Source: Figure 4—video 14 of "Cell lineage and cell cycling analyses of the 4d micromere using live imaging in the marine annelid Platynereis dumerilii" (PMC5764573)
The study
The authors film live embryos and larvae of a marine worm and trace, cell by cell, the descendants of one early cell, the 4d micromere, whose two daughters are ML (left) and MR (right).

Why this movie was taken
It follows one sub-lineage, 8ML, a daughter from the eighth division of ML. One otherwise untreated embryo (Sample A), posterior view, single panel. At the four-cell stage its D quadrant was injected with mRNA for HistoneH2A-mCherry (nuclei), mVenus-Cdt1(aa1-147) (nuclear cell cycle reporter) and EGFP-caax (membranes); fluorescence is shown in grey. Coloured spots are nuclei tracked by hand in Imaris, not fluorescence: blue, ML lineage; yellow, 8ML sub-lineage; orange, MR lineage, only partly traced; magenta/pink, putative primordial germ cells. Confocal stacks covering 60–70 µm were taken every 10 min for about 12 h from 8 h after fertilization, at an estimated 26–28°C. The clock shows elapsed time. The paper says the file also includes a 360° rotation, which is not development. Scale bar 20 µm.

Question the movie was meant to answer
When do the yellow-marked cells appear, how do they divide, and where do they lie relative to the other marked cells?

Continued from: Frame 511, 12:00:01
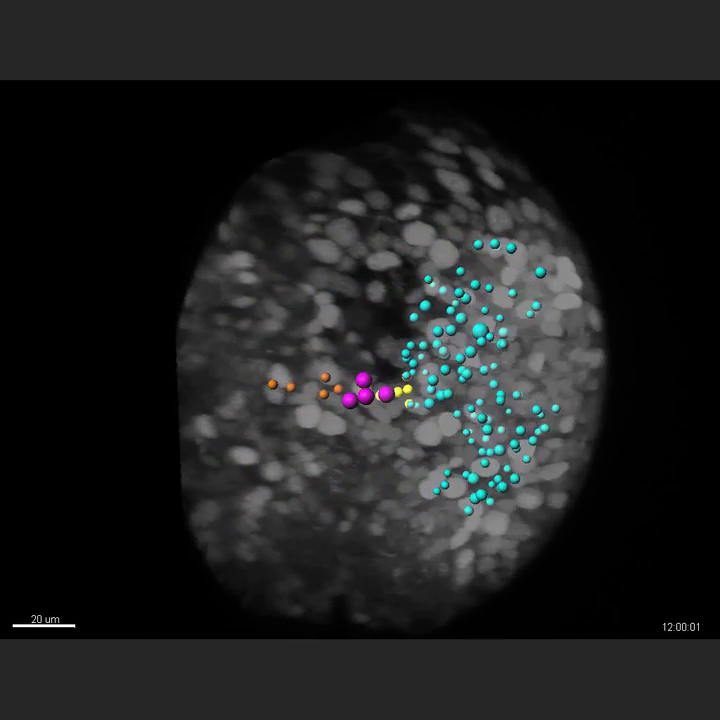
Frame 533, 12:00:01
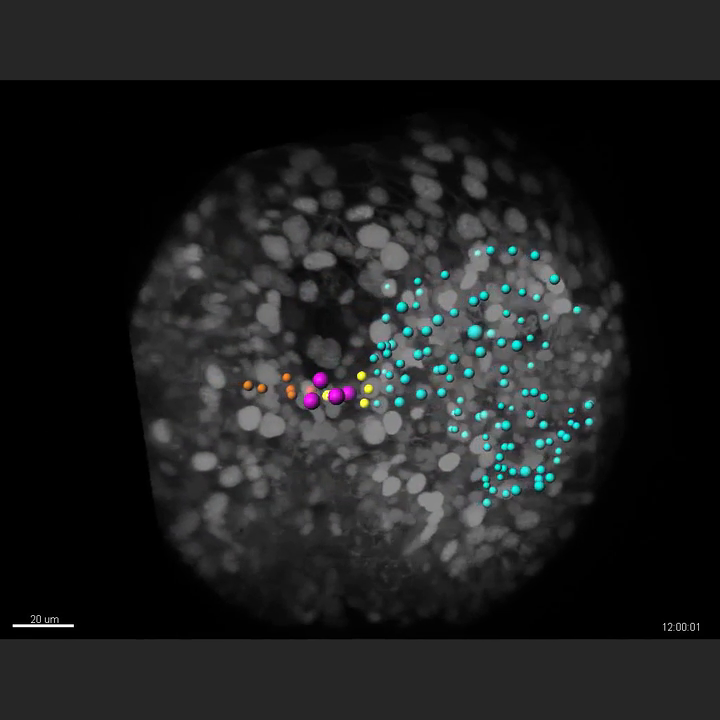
The embryo is still paused at 12:00:01, so 8ML remains at five cells, and the widening ML field and shortening MR row come from the turning view. Seen more face-on from the inner side, 8ML's progeny separate into two neighbourhoods. Three cells stand in a short column along the narrow inner edge of the ML sheet, while another lies among the putative germ cells, partly covered by them; the fifth is probably hidden there. My earlier "bridge" of four was therefore partly overlap in depth. A 3 + 2 split fits the earlier division history, with the faster branch beside the left mesoderm and the slower pair among the germ cells, so cycle length may track position, although lineage could equally set it.

The ML sheet now spans roughly 70 by 80 µm, its two lobes meeting near 8ML. A large, dim, lumpy nucleus emerges in the sparsely labelled region just inward of the germ cells. It is a plausible 4D descendant, but it is untracked.

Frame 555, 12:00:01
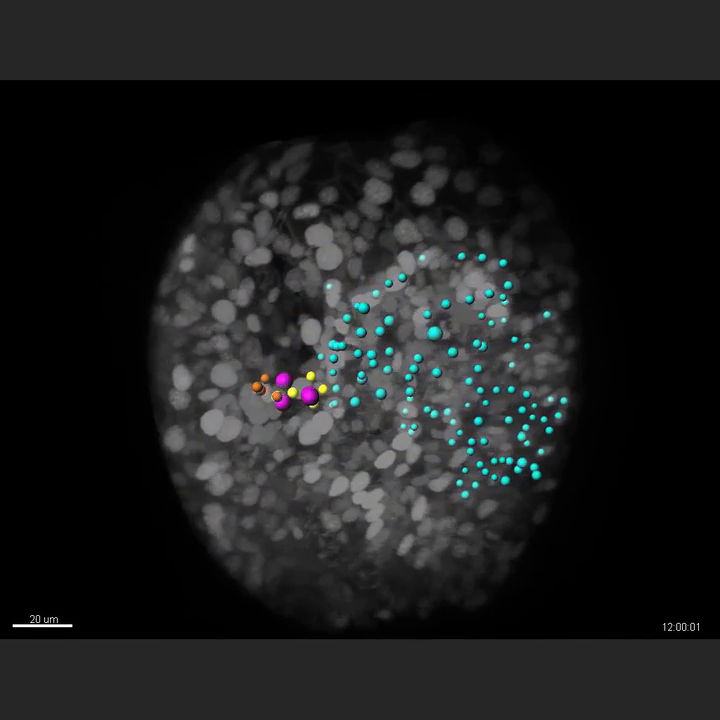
The 8ML sub-lineage has not changed: the embryo is still paused at 12:00:01, so the shrinking distances between 8ML cells, germ cells and MR come from the turning view. Partway through the turn all five 8ML cells are visible at once, three beside the inner end of the ML sheet and two among the putative germ cells. That confirms the 3 + 2 split and the hidden fifth cell, though overlap now covers the fifth again and partly hides another.

The turn also shows the shape of the mesoderm. The medial ML nuclei and the three 8ML cells beside them sweep furthest, lateral ML nuclei less, and the outer MR cells barely move or shift the opposite way. The 8ML cells and medial ML therefore lie posteriorly, with lateral ML and outer MR further forward. This fits left and right mesoderm diverging forward from a shared posterior region, probably near where ML and MR budded their progeny, with the germ cells set just inside it.

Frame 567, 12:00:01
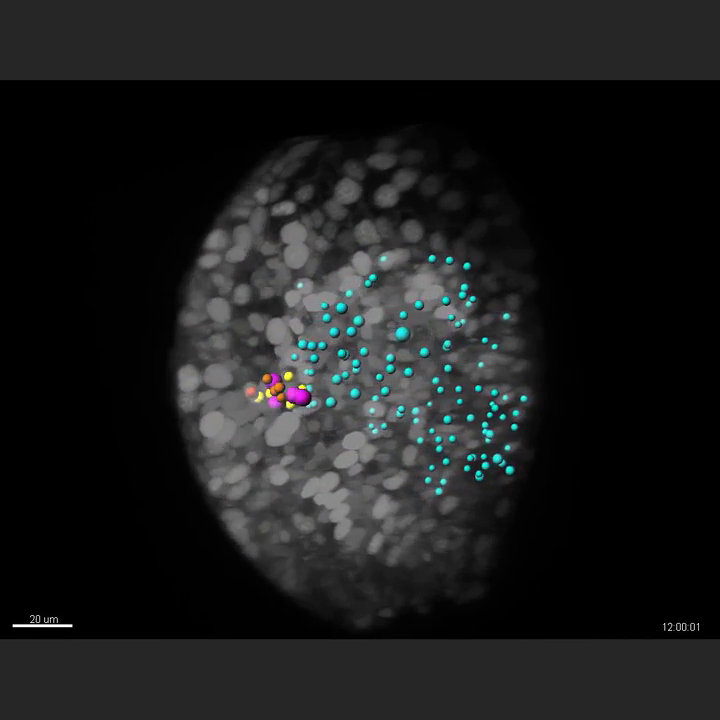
The embryo is still paused at 12:00:01, so 8ML remains at five cells, and the collapse of the germ cells, 8ML progeny and MR into one tight cluster comes from the view turning from the inner face toward the right side. The new angle separates the two 8ML branches in depth. All five cells are visible again: three border the inner end of the ML sheet, while the pair emerges on the posterior side of the germ cells.

The 8ML cells sweep further than the germ cells, and most MR nuclei shift the opposite way, crossing in front of them. The pair therefore lies mainly behind the germ cells rather than truly among them, as I wrote earlier. One MR marker moves with the pair instead, so the MR row probably starts beside it at the posterior midline before running forward. That would fit a shared posterior origin of both bands.

Four germ cells are again distinguishable, two of them overlapping.

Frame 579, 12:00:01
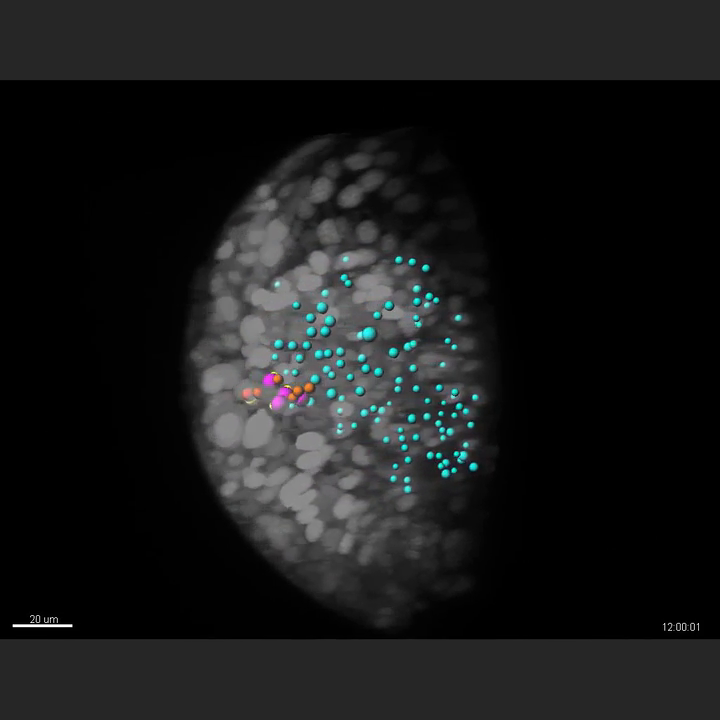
The 8ML sub-lineage still has five cells: the embryo remains paused at 12:00:01, and the yellow-marked cells vanish because the turning view puts them behind nearer cells. Approaching the right side, we see the system almost along its left-right axis, so what eclipses each 8ML branch shows what lies to its right. The three-cell branch slips behind the putative germ cells, while the late-dividing pair slips behind MR cells at the posterior end of the row. The two branches therefore have different right-hand neighbours, which could expose them to different local signals, although contact is not shown.

Two MR nuclei separate beside the pair, so the single MR marker I described there was an overlap. The other MR nuclei sweep forward across the germ cells, supporting a row that begins posteriorly. The gap between them may only reflect partial tracing. All four germ cells remain distinguishable, and the ML sheet extends forward on the far side.

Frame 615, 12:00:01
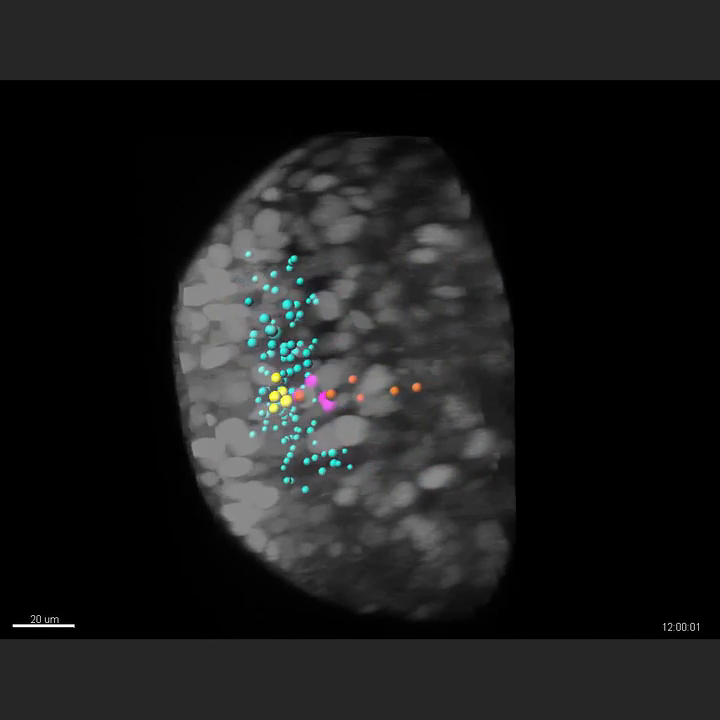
The 8ML sub-lineage keeps five cells: the embryo is still paused at 12:00:01, so the yellow-marked cells reappear only because the view turns past the right side toward the posterior. In right-side profile they are among the most posterior tracked cells, just behind the germ cells, with about 15 µm of unmarked tissue, probably ectoderm, still covering them.

All five then gather into one patch about 10 µm across, in front of medial ML nuclei. The three-cell branch and the late-dividing pair are therefore separated mainly along this line of sight. Taken over the whole turn, the pair lies about 8 µm to the right of the three-cell branch and about 5 µm more posterior, so the two neighbourhoods differ chiefly in left-right position but also in depth. The pair sits roughly 10 µm behind the average germ-cell level and the three-cell branch only about 4 µm.

The ML field narrows to a strip because its thin sheet is edge-on again, now from the opposite direction. MR fans out from a marker beside 8ML, supporting a posterior start for both bands. Germ cells overlap again; only two are clear.

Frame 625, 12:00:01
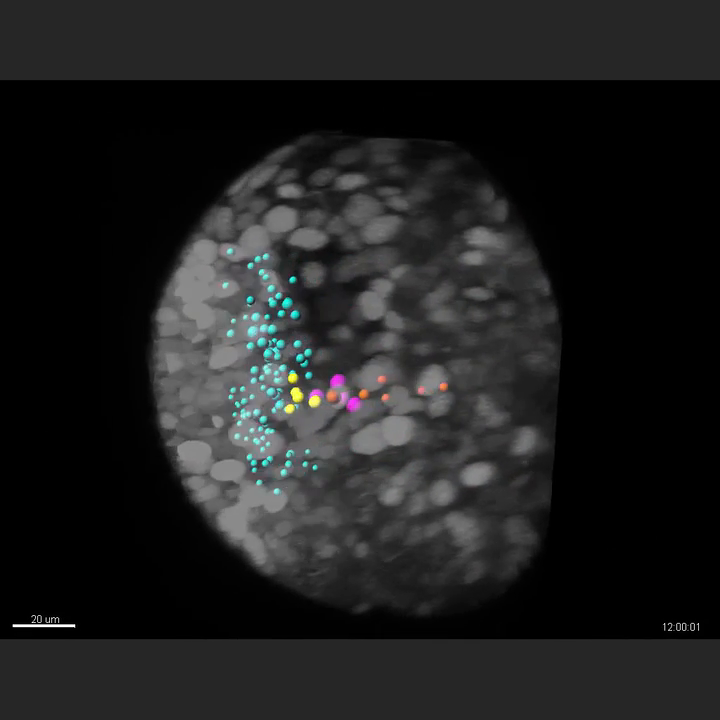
The 8ML sub-lineage still has five cells: the embryo remains paused at 12:00:01, and its compact patch opens only because the view turns from the right side toward the posterior. Both 8ML branches now begin to separate from left to right. One cell stands about 6 µm apart from the other four, against a germ cell, while those four form a column bordering medial ML nuclei. That outlier and one cell in the column sweep further than the remaining three, so they are probably the late-dividing pair, lying nearer the right side. This supports the 3 + 2 arrangement, although assigning each cell is tentative.

All four putative germ cells are distinguishable again, next to the 8ML cells, and one MR nucleus overlaps their cluster before the other five extend to the right. Most ML nuclei shift the opposite way to 8ML, germ cells and MR, as expected for left mesoderm lying farther away, so its changing outline is not migration.

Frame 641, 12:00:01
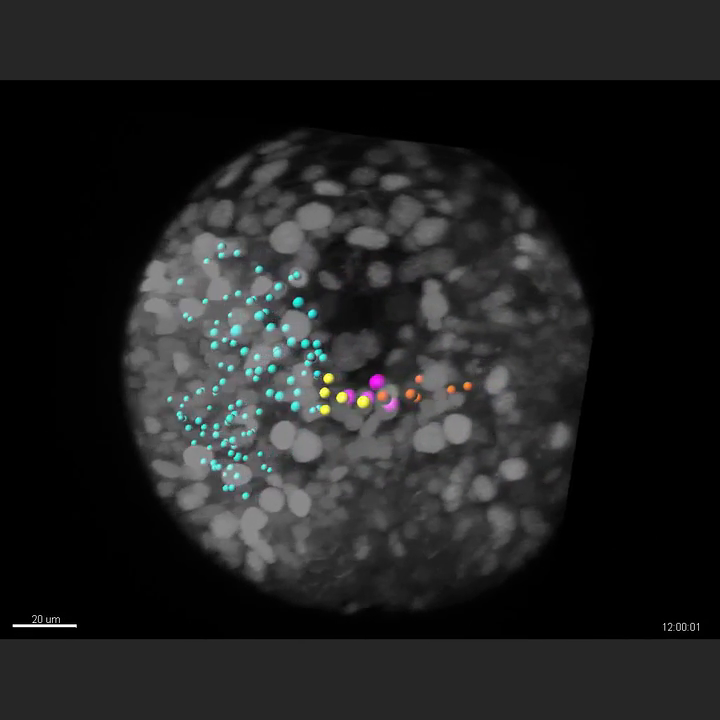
The 8ML sub-lineage still has five cells and the embryo remains paused at 12:00:01; the return to a nearly posterior view pulls its two branches apart without any migration. One cell leaves the column of four alongside the earlier outlier, so these two are very probably the late-dividing pair, as I tentatively assigned. The other three border medial ML mesoderm, while the pair lies about 7 µm apart from left to right, each cell partly covering a putative germ cell.

The pair also sweeps further than the germ cells, which supports a place just posterior to them. The innermost MR marker moves with the pair, again fitting an MR row that begins near the posterior midline. All four germ cells are distinguishable. The slower 8ML branch therefore has germ-cell and MR neighbours, and the faster one mesodermal neighbours, so local signals could contribute to their different cycle lengths, though inherited differences fit equally well.

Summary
The 4d lineage builds left mesoderm from one founder, ML, while restraining division near the midline. At 0:00 there is one ML cell, one tracked MR cell and four putative germ cells. ML then divides about every 20-50 minutes, at intervals that are uneven and longest before the eighth division. Its lateral progeny divide in a staggered way, rising to six marked nuclei by 2:22, about 40 by 6:42, 75 by 9:03 and over 100 by the end. The clock-stopped rotation shows that they form a thin, curved sheet running forward around the left flank beneath probable ectoderm.

At 3:13 the eighth division ends this series. Its large, lateral product is 8ml, which keeps dividing about every 45 minutes and builds the medial part of the sheet. Its midline product, 8ML, cycles slowly, reaching two cells by 6:42, three by 9:21, four by 11:31 and five by 11:42. The putative germ cells gather near the midline and never visibly divide. The machinery setting these different rates is not visible; inherited factors and local signals both remain possible. MR is only partly traced, so left and right cannot be compared.

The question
The movie answers this clearly for timing and cell number, and well for pedigree. 8ML is present by 3:13, remains single until at least 6:38, and has two, three, four and five descendants by 6:42, 9:21, 11:31 and 11:42. Its divisions are slow and staggered. The branch beside left mesoderm divides at 9:21, one of its progeny probably divides by 11:31 to make three cells, and the midline branch divides once, by 11:42, to make two.

The 9:03 frame shows two 8ML cells interleaved with germ cells. The final posterior view shows three beside medial ML mesoderm and two toward MR. The rotation places the two-cell branch posterior to all four germ cells, by roughly 10 µm from their average level, and the three-cell branch on average about 4 µm posterior and to their left. The innermost MR marker shares the pair's level, and the MR row runs forward and rightward from there. Final fate and contact are not shown.

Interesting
1. *The eighth division parts a fast cell from a slow one.* ML's first buds were small while ML stayed large. At the eighth division the large, fast product is 8ml, with about five cells two hours later, while 8ML waits about three and a half hours to divide. 8ML could be set aside for later growth; in older larvae the mesodermal posterior growth zone lies posterior to the germ cells (PMC3348064), which is where 8ML ends. High confidence in the different rates, low in mechanism and fate. Test: label spindles and membranes at shorter intervals in several embryos, redirect that division, and follow marked 8ML cells into later larvae.

2. *Sister 8ML branches cycle differently.* One divides after about 2.7 hours, the other after about five, and they end beside different neighbours. Local signals or unequal inheritance could explain this. Moderate confidence in the timing, low in cause, from one embryo. Test: separate the Cdt1 channel to find the lengthened phase; ablate neighbouring germ cells or medial mesoderm and re-time the divisions.

3. *Putative germ cells stay at four for 12 hours while neighbours proliferate.* This suggests arrest or very slow cycling, perhaps protecting germline fate. Other work agrees: EdU given after their birth, from 8 hours after fertilization in that study, does not label them (PMC3348064). High confidence in the absence of visible division, low in the cause. Test: Cdt1 readout and cyclin staining, plus transcription assays; longer imaging would show when they resume.

